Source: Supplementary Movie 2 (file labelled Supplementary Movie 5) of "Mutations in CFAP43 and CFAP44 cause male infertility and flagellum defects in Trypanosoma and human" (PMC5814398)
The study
The authors look for gene variants in infertile men with abnormal sperm flagella, and study two candidate genes, CFAP43 and CFAP44, in CRISPR/Cas9 mutant mice and in trypanosomes.

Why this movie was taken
It is part of the examination of sperm from the cauda epididymis of Cfap44 mutant mice. The paper has two such movies, one from homozygous (Cfap44-/-) and one from heterozygous (Cfap44+/-) males. This one is probably heterozygous, but no genotype is printed. Single panel, bright objects on a dark background; no fluorescent marker is described. Motility was measured on a Hamilton Thorne CEROS system at 37 °C in a 100 µm deep chamber. The stated acquisition setting is 60 Hz; whether these 45 frames keep that rate is unsure. No clock or scale bar. The meaning of the blue frame and magenta marks is not stated.

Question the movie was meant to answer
How do the flagella and sperm of males of this genotype behave?

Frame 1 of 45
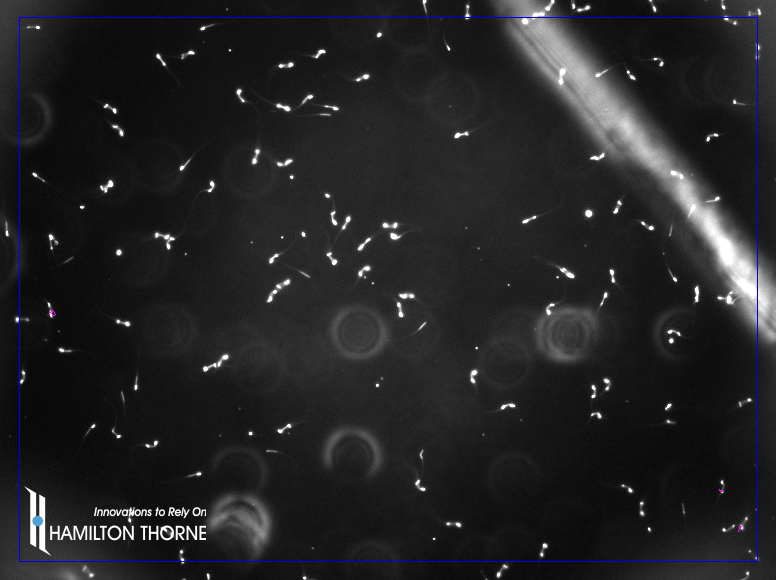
These are mouse sperm released from the cauda epididymis, where sperm normally have matured and can start swimming once diluted into medium. Each sperm has a head, a midpiece packed with mitochondria, and a long principal piece. Through the midpiece and principal piece runs the axoneme, a ring of nine microtubule doublets around a central pair. Dynein arms slide neighbouring doublets, and regulated switching of their activity turns sliding into travelling bends that push the cell forward. Work in ciliates and algae places CFAP44 near an inner-arm dynein, where it probably helps control that motor. The experiment therefore asks whether sperm from these males, probably carrying one working Cfap44 copy, can still beat and make progress.

The sperm are mostly dispersed, with a few touching or crossing. Many carry a second bright body just behind the head, giving a dumbbell outline; this is probably a cytoplasmic droplet retained near the end of the midpiece, though a scattering midpiece bend could look similar. Where tails lie in focus, they extend well beyond this body as thin filaments, some nearly straight and others gently curved, so these cells at least have assembled long flagella. Tail ends are too faint to exclude shortened or malformed flagella elsewhere. A curve in one frame could be an active bend or a resting shape, so motility remains open.

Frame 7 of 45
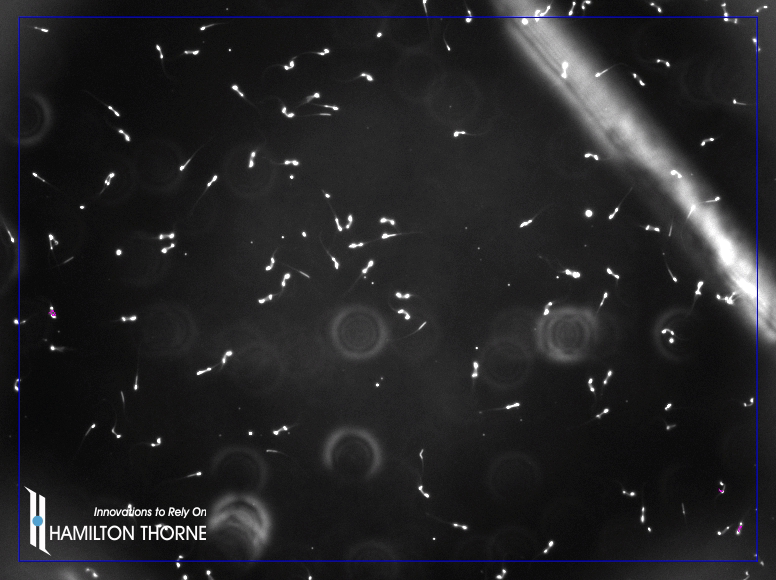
Many of these sperm are actively beating, so the motility question left open earlier now has an answer for them. The midpiece between the head and the second bright body bends and straightens repeatedly while neighbouring cells change out of step, which passive flow would not do. The lone sperm left of centre goes from straight to arched and back about every three frames. That would be near 20 Hz if the frames are 60 Hz, though sampling this coarse could misjudge the rate. Dynein-driven sliding is evidently being switched on and off in a regular cycle in these cells.

The beating already produces travel: most moving sperm advance by about half the distance between head and second body in six frames, head first, while only a handful beat nearly in place. Several straight-tailed cells keep the same posture and place, so the population mixes active and inactive sperm. Some of these still filaments end in a thin rod with no bright head, so they are probably detached tails rather than whole cells.

The second body persists in straight as well as bent cells, favouring a retained droplet over a bend artefact.

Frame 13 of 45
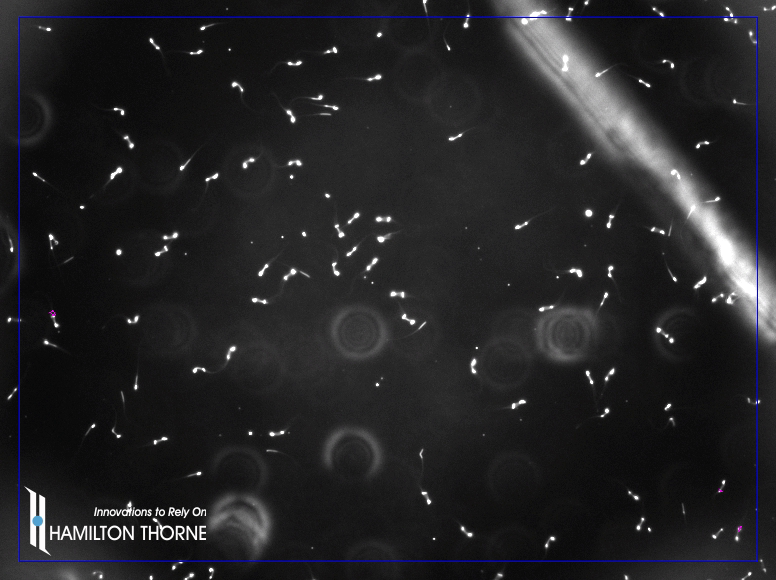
Nearly all the beating sperm are now clearly swimming progressively, because their beats add up to forward travel. Most have advanced a head length or slightly more over six frames, head first with the tail trailing. Neighbours travel in different directions while bright particles and straight-tailed sperm stay put, so flow is not carrying them.

The midpiece cycles through straight and arched shapes, most plainly in the sperm just above the central cluster, which returns to a similar pose about every four frames. That would be roughly 15 Hz at 60 frames per second, so the earlier estimate near 20 Hz should be softened. The lone sperm left of centre now arches to the opposite side from its earlier arches, which fits dynein activity alternating across the axoneme, although a roll of the cell could look similar; waves passing down the faint tails would supply the thrust.

Only a few sperm bend with little net advance, among them one beside a large out-of-focus ring far from the cluster. It may be stuck to glass, or beating too weakly or asymmetrically. The straight-tailed cells remain inactive, perhaps dead or damaged during release; the frames cannot tie this variation to Cfap44.

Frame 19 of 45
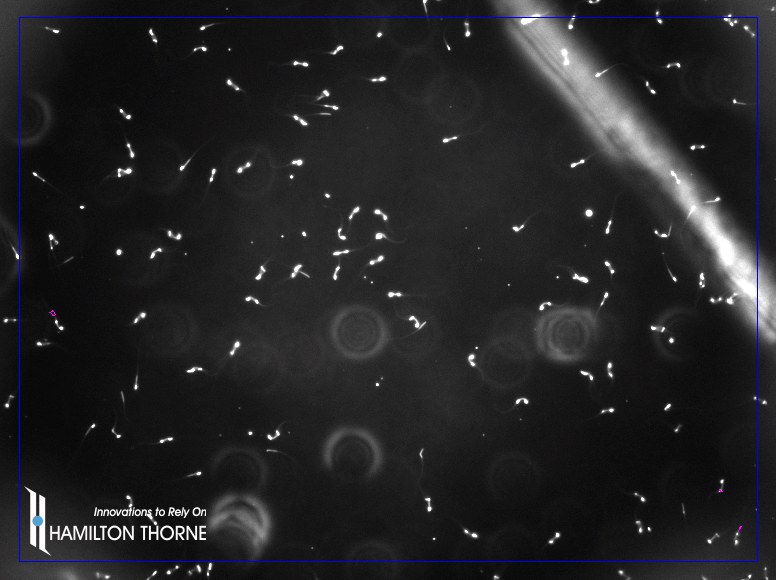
The motile sperm keep beating and pushing forward, with no sign of fading. Most advance by about half the distance between head and second body over six frames, while the straight-tailed cells beside them do not move. If that distance is a mouse midpiece, roughly 20 µm, and the rate is 60 Hz, this is on the order of 100 µm/s, a plausible speed for vigorous mouse sperm.

There is no single beat rate. Some midpieces repeat a pose in about three frames, while one sperm at the lower edge of the central cluster takes four to go from straight to hooked and back, yet still covers nearly half a head-to-second-body length. A neighbour just above it swings from oblique to nearly crosswise as its midpiece arches, and travels almost twice as far, so neighbours in the same fluid differ in how much progress their beats yield.

Far from the cluster, two sperm swim pressed side by side, their paired second bodies and tails visible at moments, and they advance about as fast as single cells. Mouse sperm attached to one another in duos and trios have been described before, with a proposed benefit for progression (PMC4354980), but this pair shows no obvious gain in speed.

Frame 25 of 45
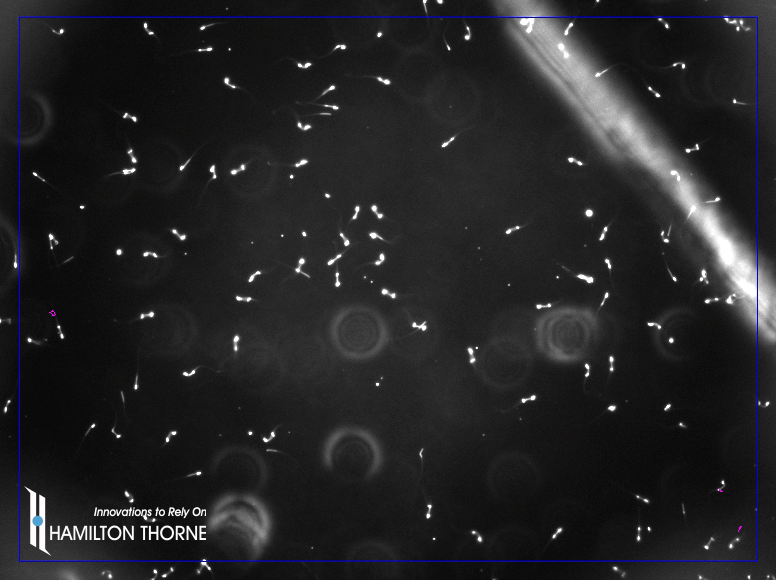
The motile sperm keep up coordinated beating, and two neighbours above and to the left of the central cluster show that it drives real swimming. They move in opposite directions by up to about half a head-to-second-body length, which drift could not do. The one heading left is straight, arched twice, then straight again in each of two successive three-frame cycles. This repetition suggests orderly switching of dynein activity in this cell, near 20 Hz if the rate is 60 Hz.

The fast sperm in the cluster swings from crosswise to steep, back to crosswise, and then oblique, while still advancing most of a head-to-second-body length. These apparent turns are probably yaw, the head being levered sideways by each flagellar bend, rather than changes of course.

A nearby sperm on the cluster's upper side has a long visible tail and no distinct second body, and it too moves forward by about half that length, so the second body is not needed for beating or thrust. The straight-tailed sperm remain inactive. The mixture persists, with no clear change in overall vigour.

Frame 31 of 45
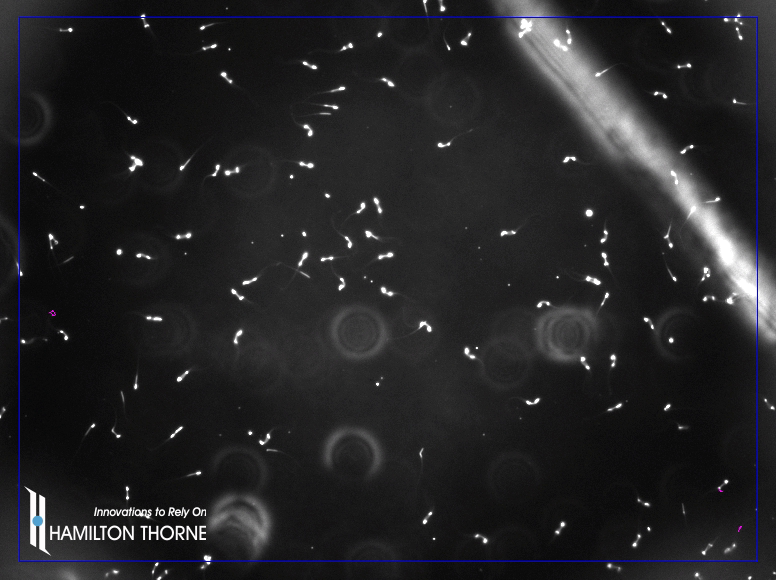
The motile sperm keep their beats going, and each cell runs at its own rhythm. Of the two sperm left of the central cluster, the leftward swimmer I followed before tilts one way, then the other, then straightens every three frames while advancing about half a head-to-second-body length or slightly more. Its neighbour arches strongly only once in the interval and gains a little less ground. Each axoneme probably times its own dynein switching, with energy supply and viscous load helping set the rate, although three or four samples per beat cannot define the waveform.

The yawing sperm in the cluster swings between oblique and crosswise yet moves left by most of a head-to-second-body length, so head yaw and progress coexist. The sperm below it advances by more than half that length as it bends.

Farther left, two sperm converge until their bodies overlap. They may touch or merely cross at different depths. The straight-tailed sperm remain inactive.

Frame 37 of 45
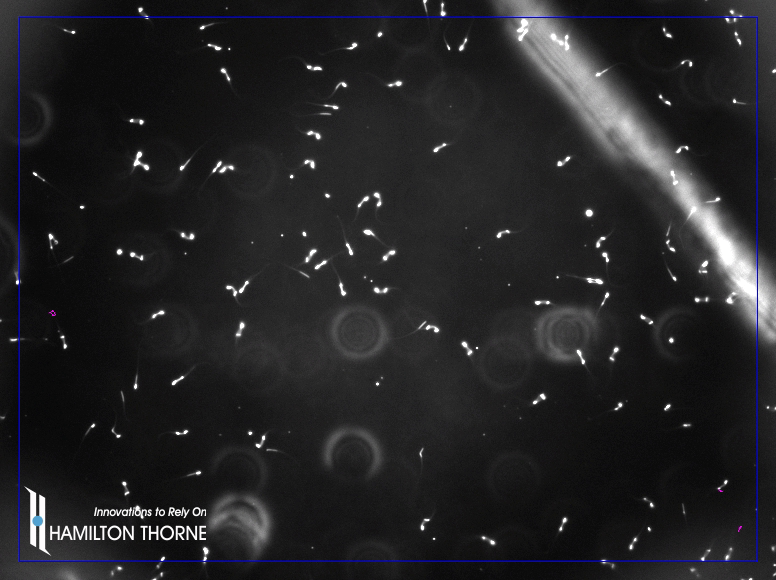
The motile sperm keep swimming, and the sperm at the lower edge of the central cluster shows a beat and its thrust together. It changes from hooked to nearly straight and advances more than half a head-to-second-body length, head leading, with its long tail showing behind. A sperm just above it makes similar or greater headway, and its trailing tail also becomes visible as the midpiece straightens. The tails probably enter and leave the focal plane as the flagellum beats or the cell rolls, so a missing tail does not mean a short one.

Beat rates still differ. Left of the cluster, one midpiece arches at three-frame spacing, while the long-tailed sperm on the cluster's upper side stays nearly straight for much of the interval.

The overlapping pair has opened into a V as the heads pass each other, suggesting crossing or brief contact rather than firm clumping. Beside them, the leftward swimmer has now run into a sperm heading across its path, and their bodies come together. Straight-tailed sperm remain still.

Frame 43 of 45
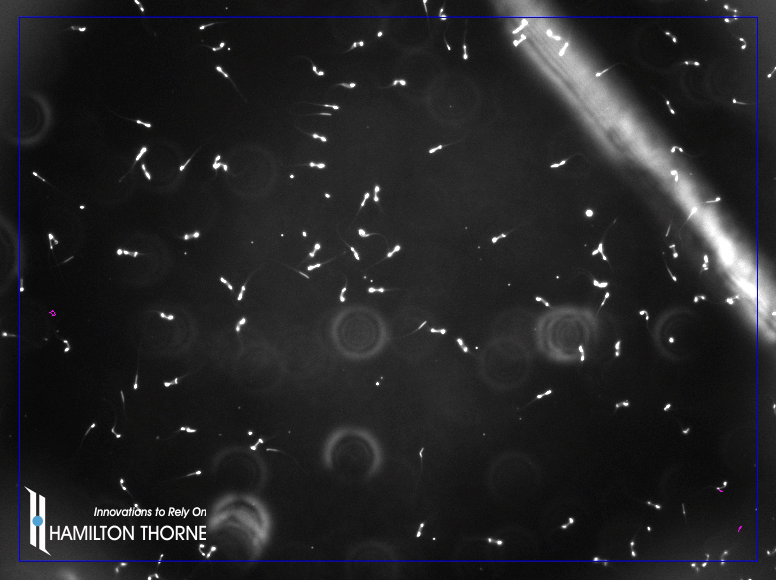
The motile sperm keep swimming to the end with no visible loss of vigour, and encounters between them end in different ways. The far-left pair that overlapped has swum apart, which favours crossing or brief contact over adhesion. The leftward swimmer and the sperm it met are still together, both midpieces bending, so contact there may be lasting longer or their paths may simply overlap. Lower down, another sperm rocks from one tilt to the other and still advances most of a head-to-second-body length, so its sideways swings accompany real thrust.

The sperm at the lower edge of the central cluster goes from nearly straight to hooked about every three frames, faster than the four I gave earlier; sparse sampling or a varying beat could explain this.

The long-tailed sperm on the cluster's upper side behaves differently. It stays nearly straight for several frames, then hooks sharply while its long tail arcs, yet its head still moves forward by about half a head-to-second-body length. Its dynein switching may be slower or more one-sided than its neighbours', but the beat produces ordinary progress.

The straight-tailed sperm remain still. If these males are heterozygous, one working Cfap44 copy probably suffices for progressive beating in many sperm, but this movie alone cannot show that.

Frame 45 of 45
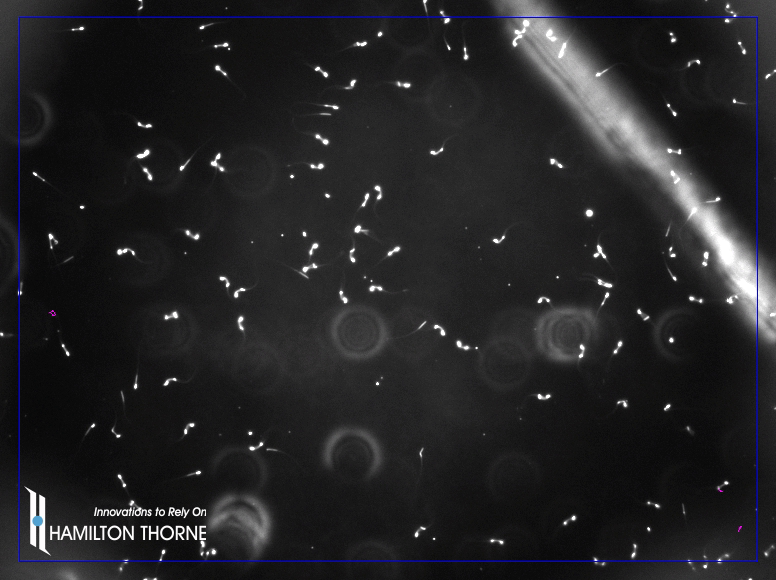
The motile sperm are caught partway through their beats, since two frames (about 33 ms at 60 Hz) are too short to judge progress. Left of the central cluster, one sperm below the close pair swings from one oblique tilt through upright to the opposite tilt, and another lower left does the same across the horizontal. Such two-sided swings are expected if dynein activity switches across the axoneme, with each bend levering the head sideways. In the pair itself, both midpieces go from nearly straight to hooked, and one shows a long curved tail behind it.

The upper cluster sperm lets go of its sharp hook, its tail takes a new angle, and its head moves on by a fraction of a head-to-second-body length. Uniformly slow switching, which I suggested before, now looks less likely than an uneven beat, and a tethered head does not fit this movement. The sperm that met the leftward swimmer remains against it.

The straight-tailed sperm remain still. The sample therefore ends as it began, with many actively beating flagella beside inactive ones, and only a genotype-matched comparison could tie that mixture to Cfap44.

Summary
These cauda epididymal sperm swim by bending their flagella. Dynein arms slide neighbouring axonemal doublets, and switching their activity turns sliding into bends that rock the head and, passing down the tail, should supply thrust.

Frame 1 shows dispersed cells, several with long tails. By frame 7 many midpieces are flexing and most moving cells have already advanced, and by frame 13 nearly all of them are clearly travelling head first in different directions. Poses mostly repeat every three to five frames, roughly 12–20 Hz if the rate is 60 Hz, though sampling is sparse. By frame 45, about 0.73 s at that rate, a typical swimmer has travelled around four head-to-second-body lengths, and the fastest about six, on fairly straight courses. That is of the order of 110 µm/s for the typical cell if this distance is about 20 µm. The advance per six frames stays steady throughout, so vigour did not decline.

Two cells that overlapped around frames 29–37 had separated by frame 43, another pair that met around frames 34–37 was still together at frame 45, and one duo swam side by side for the whole movie. About twenty-five sperm or tail-like filaments, mostly straight, never moved.

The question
The movie largely answers this. About 60 sperm carry actively beating flagella and almost all of them swim progressively: frame 7 establishes beating and first travel, frames 13, 25 and 37 show it accumulating, and frame 45 shows it continuing. Only a few beat with little progress, and a minority stay inactive, visible in place from frame 1 to frame 45. Long tails appear in many cells, but thin tail ends are too faint to rule out malformations.

For the males sampled, flagellar function is therefore largely preserved. The study's other sperm film, made in the same kind of chamber, is strikingly different: almost every sperm and particle stays in place, with only occasional twitching tails. That fits the total sperm immotility reported for mice lacking Cfap44 (PMC6398242) and supports reading the present movie as Cfap44+/-. If so, one working copy probably suffices for progressive swimming. The mismatched labels and lack of a wild-type film still prevent a firm conclusion about gene dosage.

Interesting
Nearly all swimmers carry a second bright body behind the head, whereas most inactive sperm lack it. It is probably a cytoplasmic droplet: in mice these sit mainly at the end of the midpiece, and epididymal sperm without one are generally immotile (PMC3796460). There are exceptions here, at least two swimmers without a distinct second body that keep a normal pace, and at least one straight, still sperm that has one. I am fairly sure of the association and unsure whether the droplet helps motility or is simply lost when cells are damaged. Phase contrast, a membrane-integrity dye and droplet scoring by motility would test this.

Swimmers differ in rhythm and in progress per bend. This could reflect energy supply, dynein regulation, rolling or contact with the glass. The variation is fairly certain, but its cause is not. Filming single cells at 200 Hz or more in a deeper chamber, with wild-type controls, would separate these.

Inactive filaments are not all alike. About a third end in a thin rod without a bright head and are probably detached tails, and small bright oval bodies nearby may be detached heads, so some of the immobility may come from breakage during preparation. The rest hold fixed postures, mostly straight, a few sharply bent; they may lack ATP or dynein activation, or have structural defects. This is speculative. Viability staining, demembranation and ATP reactivation, then electron microscopy, could distinguish broken, dead, unactivated and structurally defective flagella.

